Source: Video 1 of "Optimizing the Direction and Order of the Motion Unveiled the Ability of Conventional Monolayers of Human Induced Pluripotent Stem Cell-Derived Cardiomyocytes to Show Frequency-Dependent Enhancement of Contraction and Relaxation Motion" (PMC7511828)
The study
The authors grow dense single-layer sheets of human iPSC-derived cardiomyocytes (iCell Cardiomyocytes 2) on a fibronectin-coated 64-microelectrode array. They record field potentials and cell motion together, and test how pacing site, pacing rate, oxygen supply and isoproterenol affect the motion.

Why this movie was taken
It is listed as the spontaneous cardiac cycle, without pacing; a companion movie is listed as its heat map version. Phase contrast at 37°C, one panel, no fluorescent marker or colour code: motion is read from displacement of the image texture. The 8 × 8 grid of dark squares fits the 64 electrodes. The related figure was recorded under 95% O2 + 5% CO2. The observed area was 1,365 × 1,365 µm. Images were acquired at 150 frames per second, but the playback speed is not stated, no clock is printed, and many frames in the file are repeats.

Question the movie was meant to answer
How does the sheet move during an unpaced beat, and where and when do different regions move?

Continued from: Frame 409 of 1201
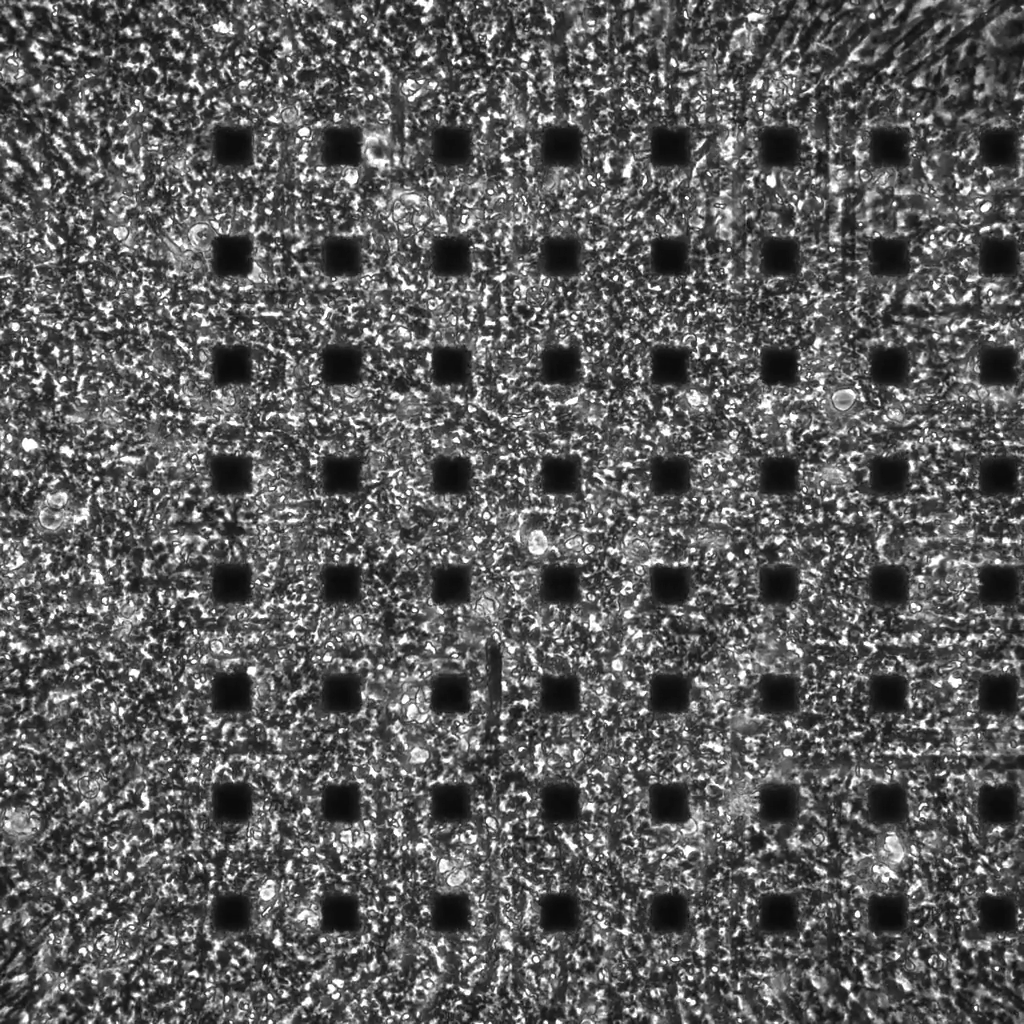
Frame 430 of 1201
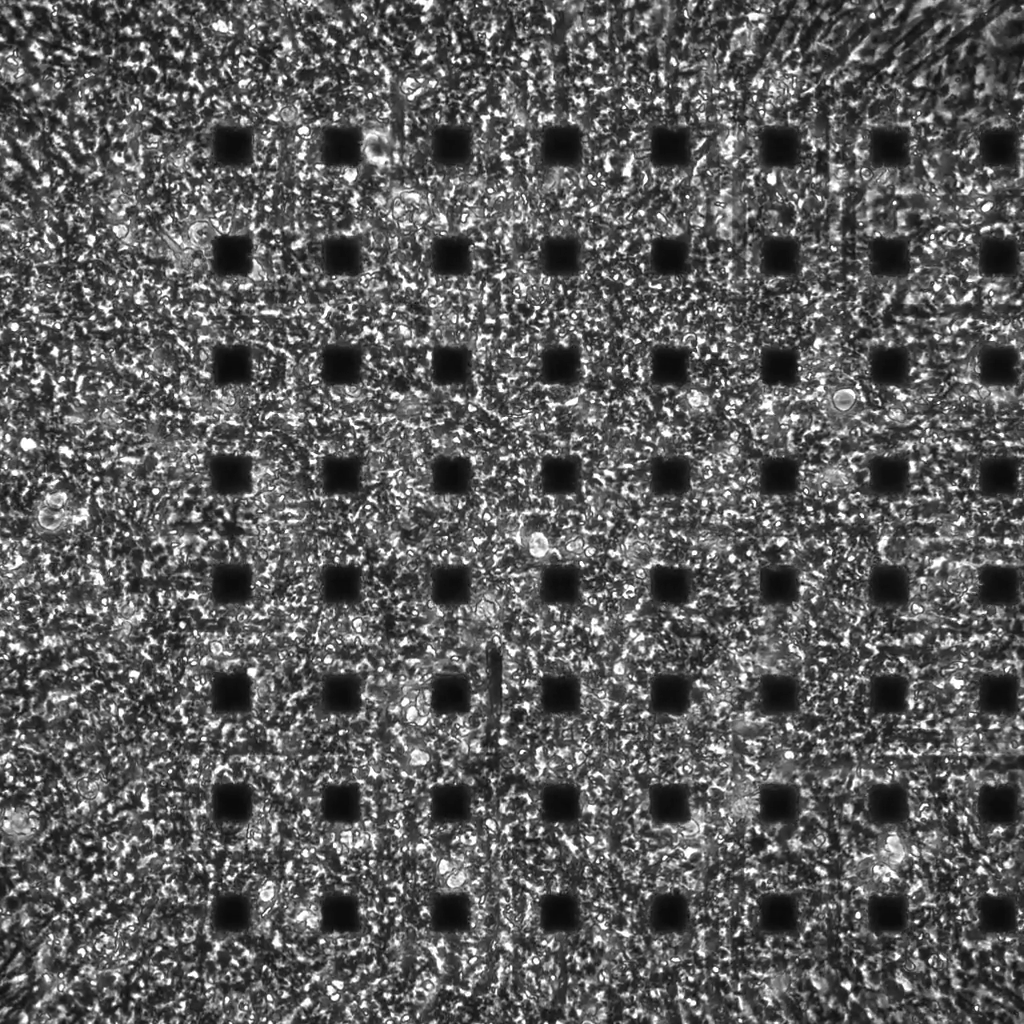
The sheet relaxes and passes its resting position. The rounded body near the array centre returns from its contracted place and ends about 1.5 µm beyond rest, toward the electrode below it. Across the array the converged tissue opens out again, and by frame 430 it is about halfway into the reversed displacement. The paired bodies left of the array also shift by nearly 1 µm, and only the electrodes stay still.

Underneath, SERCA and sodium–calcium exchange are probably lowering calcium, cross-bridges detach, and strained cytoskeleton and adhesions restore the cells. The travel past rest repeats that of the first beat, so it is a regular part of this sheet's relaxation rather than a chance event. It probably means that early-relaxing cells are being stretched by neighbours still under tension.

Lower-central cells again begin their return slightly before most others. Having moved late and let go early, they may hold active force for a shorter time, or simply yield to stronger surroundings.

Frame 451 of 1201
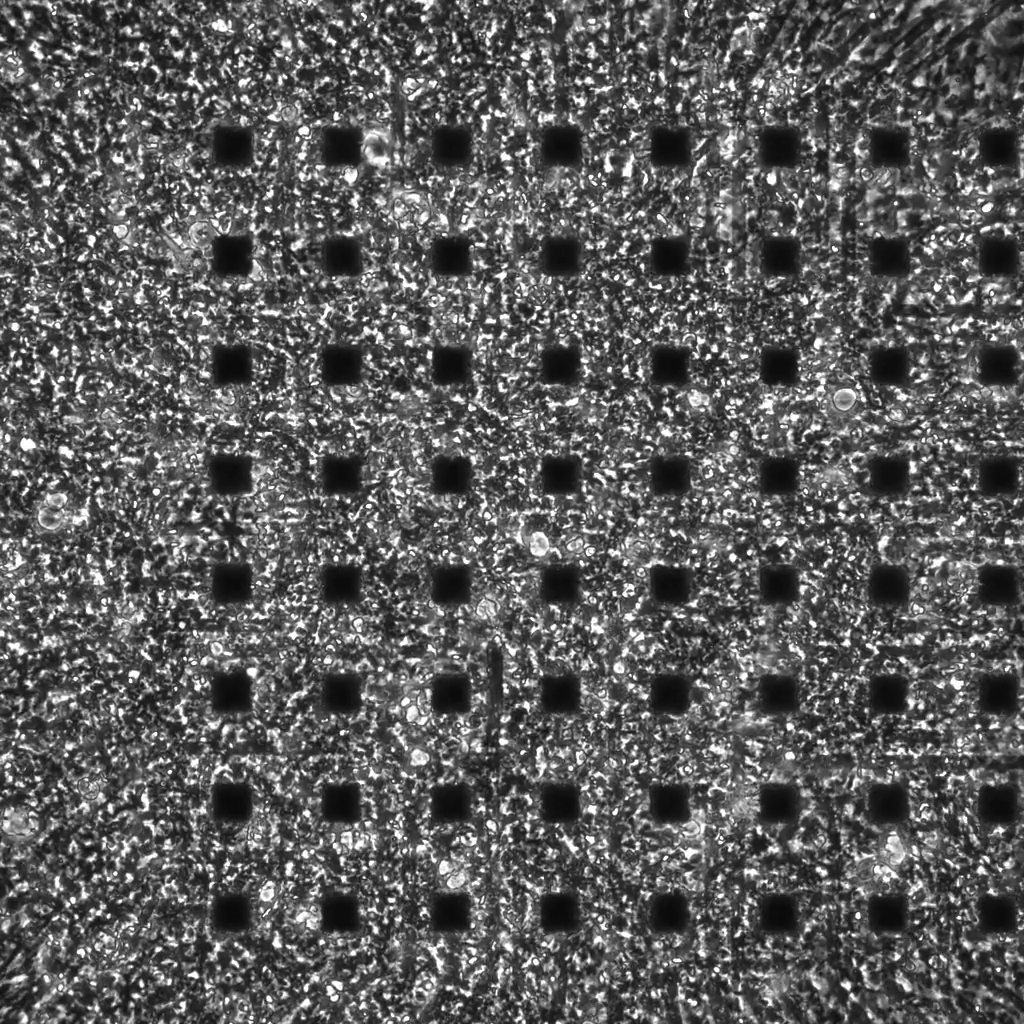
The sheet reaches its greatest displacement beyond rest near frame 442 and starts to come back. Cells have moved away from the middle electrode rows by about 1.2 µm in a typical patch and over 3 µm in the lower right, and by frame 451 the typical displacement has fallen by about half. The body near the array centre is returning already, whereas the one beside the third electrode column still lies about 1.3 µm below its resting place.

This second reversal is what uneven relaxation predicts: as the last tense regions release, the cells they had stretched shorten passively to their resting length. The difference between the two bodies suggests that release does not end everywhere at once.

Calcium is probably falling toward its diastolic level and few cross-bridges remain, so elastic cytoskeleton and adhesions increasingly set cell position. The sheet is not at rest yet.

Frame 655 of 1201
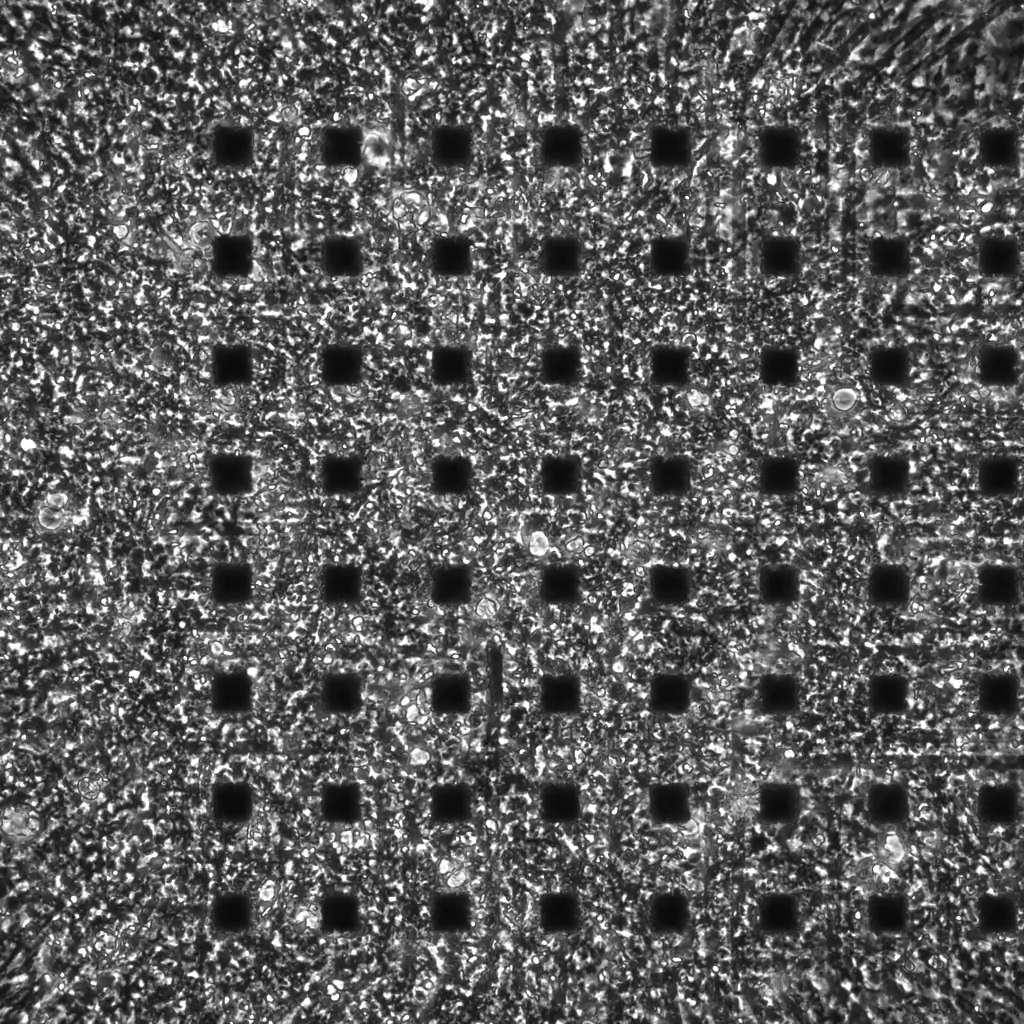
The sheet completes its return within roughly the first 15–20 file frames and then stays in mechanical diastole for most of this long interval. The rounded bodies on the lower-central cells come back to their resting places, with a last slow creep of about 0.2 µm that fades afterwards. Before the end, cells again lie within about 0.1 µm of their positions before the beats.

With few cross-bridges attached, elastic cytoskeleton and adhesions probably hold the cells in place while pacemaker currents and sodium–calcium exchange slowly bring the membrane toward threshold, none of which moves the sheet. No smaller contraction interrupts the rest, so there is no sign of an early or incomplete beat.

At frame 655 a new contraction has just begun: a typical patch has moved about 0.2 µm, in the directions of the earlier shortening strokes and in all parts of the field. It comes close to 274 file frames after the previous onset, matching the earlier interval.

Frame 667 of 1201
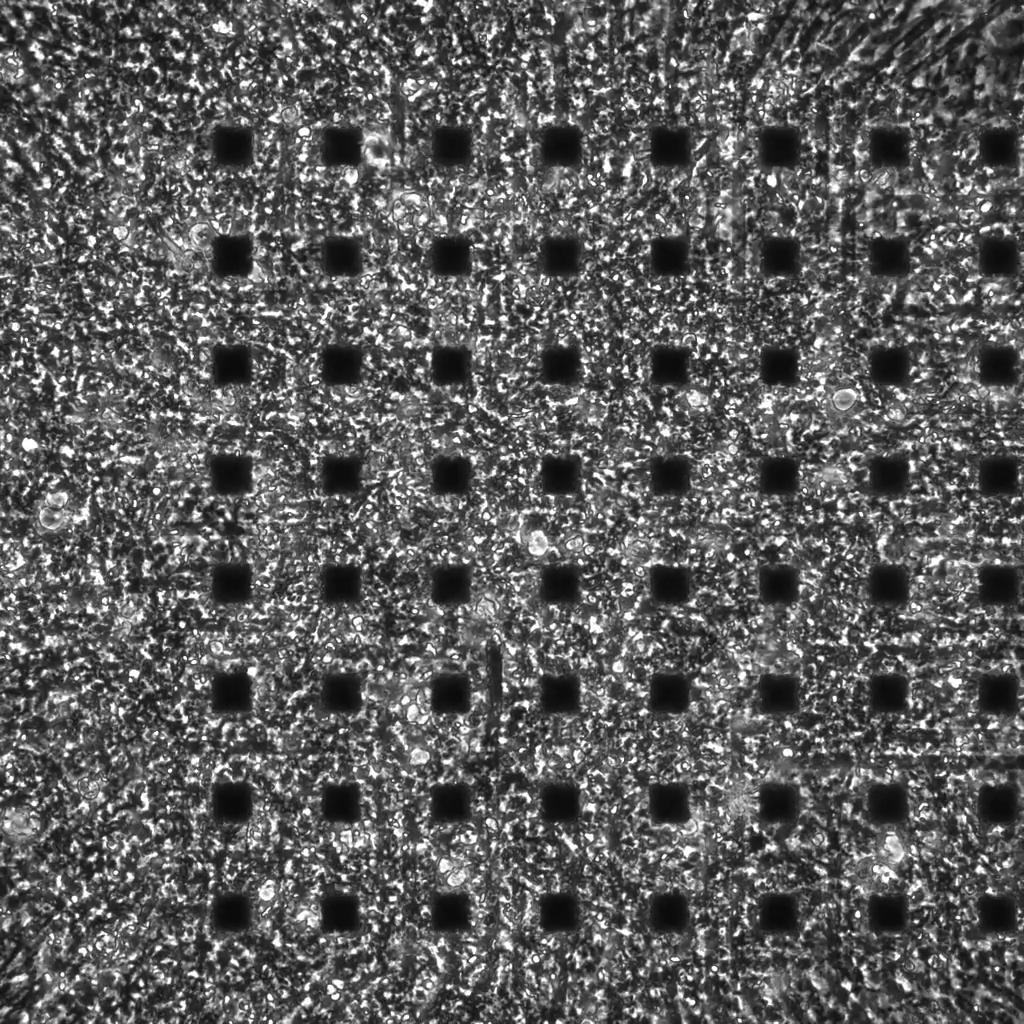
The sheet is well into its third shortening stroke, with about 70% of the peak displacement reached by frame 667. A typical patch is about 1 µm from rest, and cells from the upper and lower-right parts of the array converge on the middle electrode rows. The rounded body near the array centre has moved about 1.4 µm away from the electrode below and to its right, and the paired bodies left of the array about 0.7 µm.

The beat follows the previous one by about 274 file frames, the same interval as before. A stable spontaneous pacemaker driving a coupled sheet would explain this, with each action potential triggering calcium release and cross-bridge recruitment.

All parts of the field take part from the start, with no side leading. The lower-central cells again lag and only now begin to follow. Since this order repeats, it probably reflects lasting local differences in force, stiffness or anchorage, and it does not locate the pacemaker.

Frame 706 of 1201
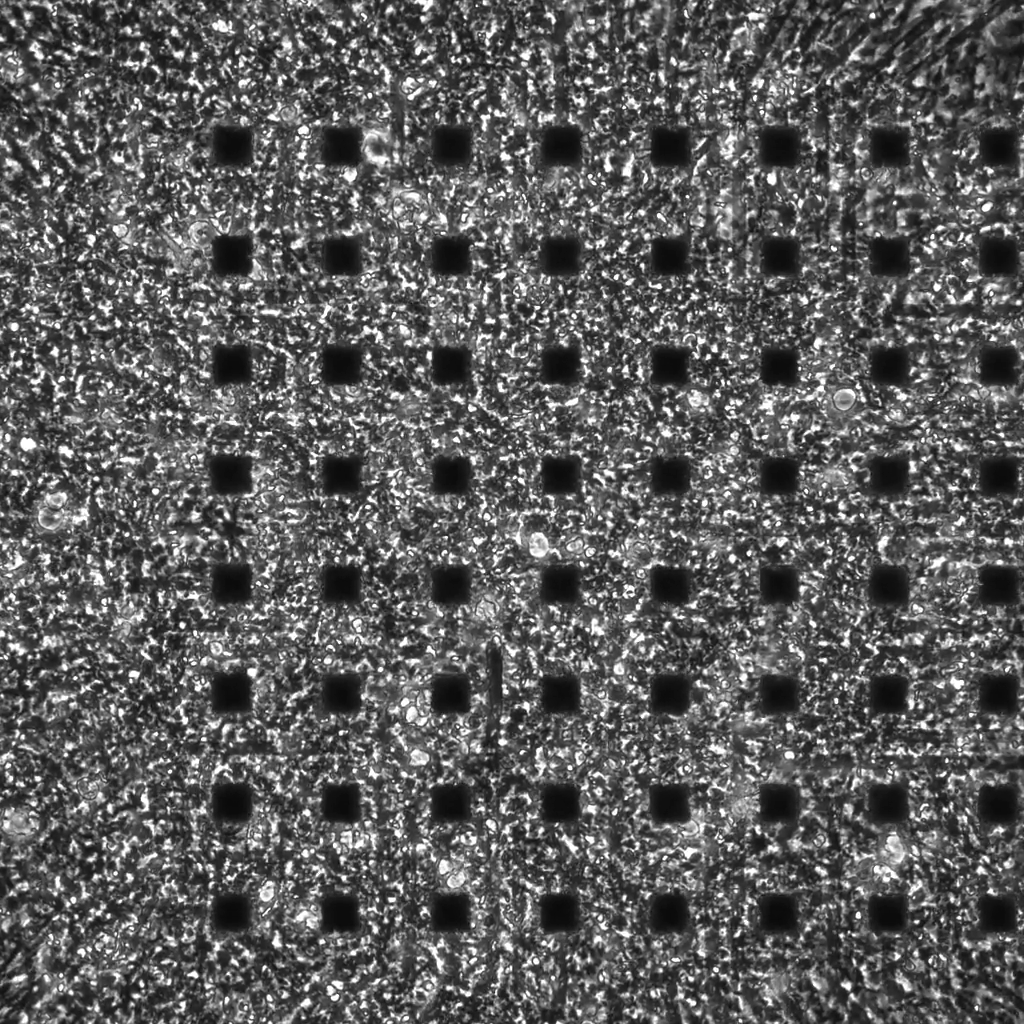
The sheet finishes shortening, peaks at about frames 679–682, and then relaxes past its resting position. At the peak a typical patch is 1.4 µm from rest and the rounded body near the array centre about 2 µm. By frame 706 that body has crossed back and lies about 1.6 µm beyond rest, toward the electrode below it, and the tissue is spreading away from the middle electrode rows. The electrodes stay in place, so the cells are moving within the sheet.

Falling calcium is probably releasing cross-bridges, so strained cytoskeleton and adhesions pull the cells back, and regions still under tension then probably stretch those that relaxed first.

The peak and the reversal come about 274 file frames after those of the previous beat, with the same size and pattern. Contraction strength and relaxation order are thus as reproducible as the rhythm, as expected when calcium release, anchorage and stiffness change little between beats.

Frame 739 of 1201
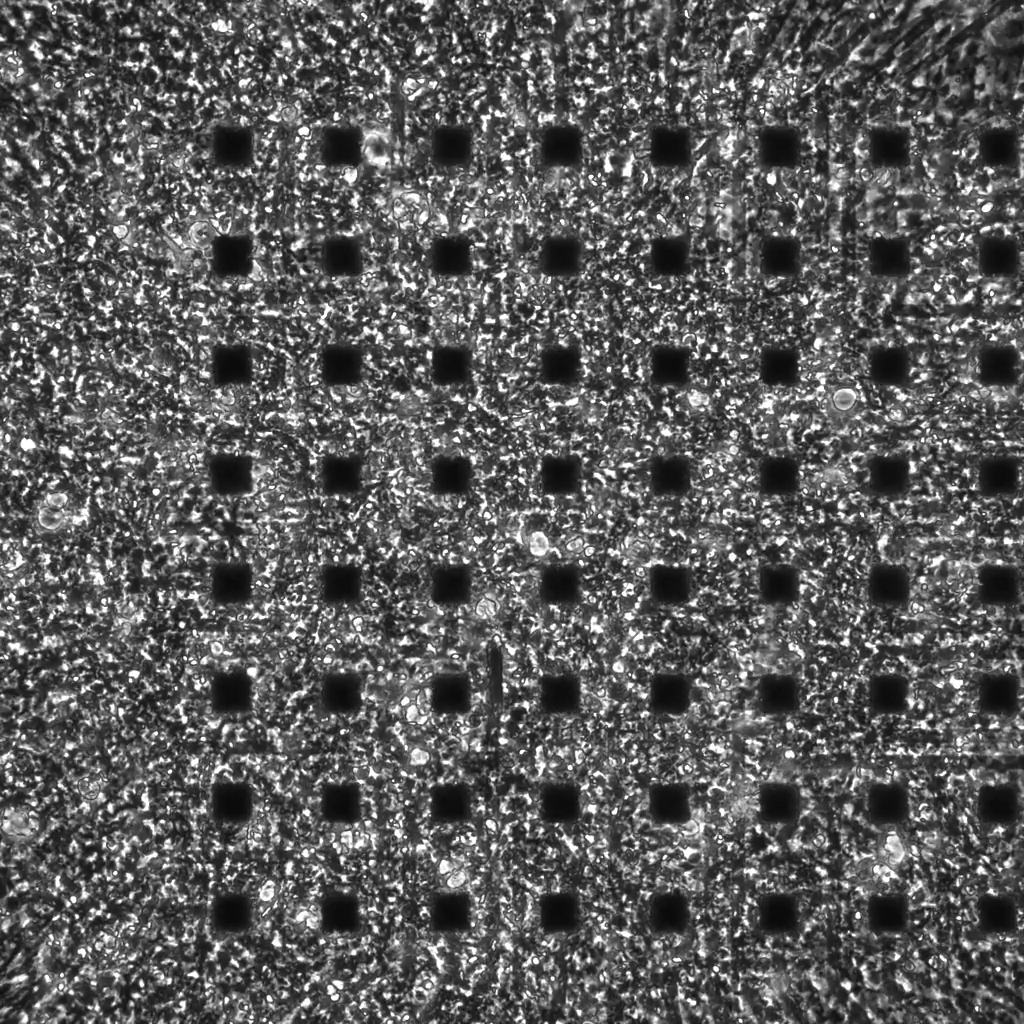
The sheet goes to its greatest displacement beyond rest, near frames 715–718, and then returns almost to rest. Lower-central and lower-right cells are first carried further from the middle electrode rows: the body beside the third electrode column ends about 1.5 µm below its resting place before it comes back. By frame 739 a typical patch is only about 0.2 µm from rest.

This is the third time that relaxation has overshot and then settled, so the reversal belongs to the normal beat here. It fits cells that relax early, are stretched by tension remaining in their surroundings, and shorten passively once that tension fades. The movie does not show force, so elastic rebound cannot be excluded.

With calcium probably near its diastolic level, few cross-bridges should remain attached. The small remaining offset is likely slow viscoelastic creep of cytoskeleton and adhesions.

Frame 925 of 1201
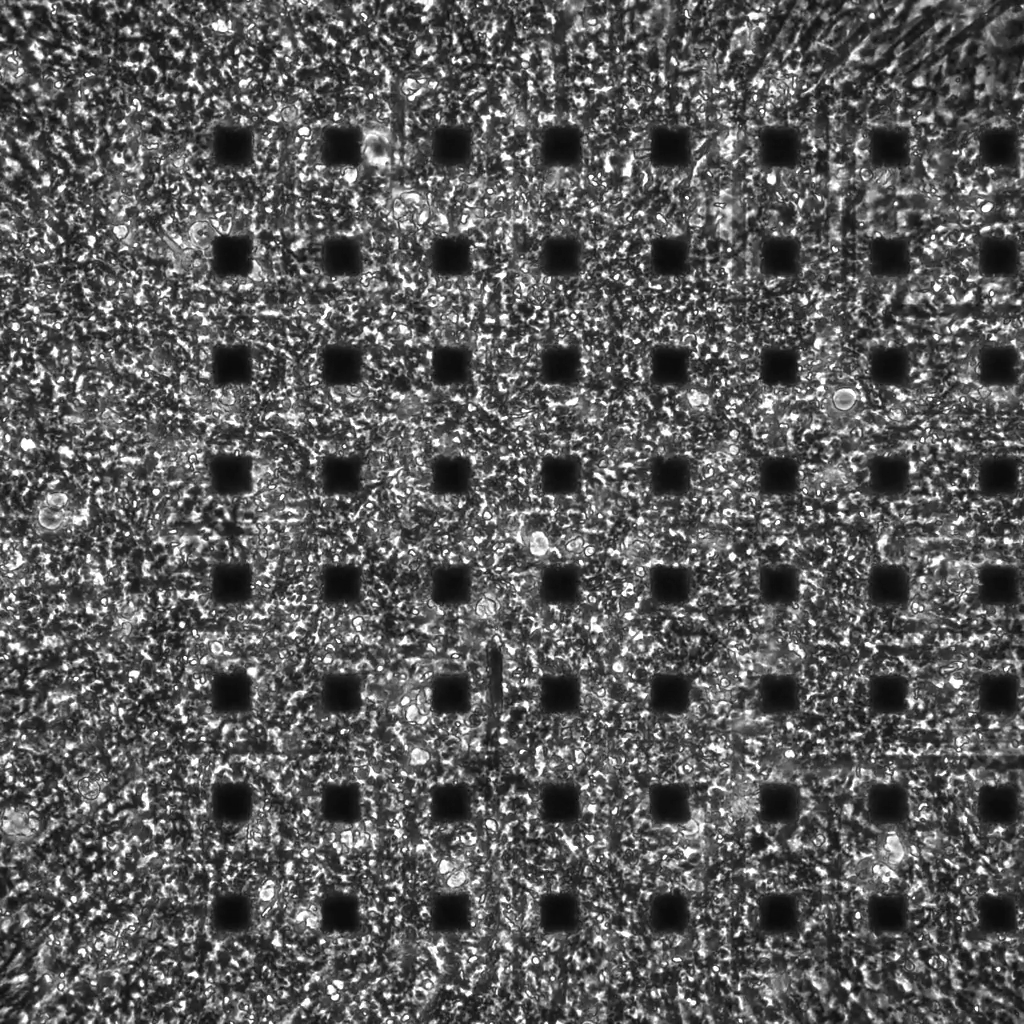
The sheet stays in mechanical diastole throughout this interval. The last 0.2 µm or so of offset fades slowly, and by the end the cells lie within about 0.1 µm of their positions before the first beat. The rounded bodies on the lower-central cells keep their places. Earlier beats took roughly 85 file frames from first movement to near-rest, so a full extra beat would have been obvious here.

The return to the same resting positions suggests that cytoskeleton and adhesions recoil elastically and that little tension is left over. A slow tail without net creep fits a viscoelastic network settling after cross-bridges have let go.

The quiet stretch is compatible with a stable pacemaker, since such cells are known to depolarise slowly toward threshold without moving. If the spacing of about 274 file frames holds, the next contraction should begin just after this point.

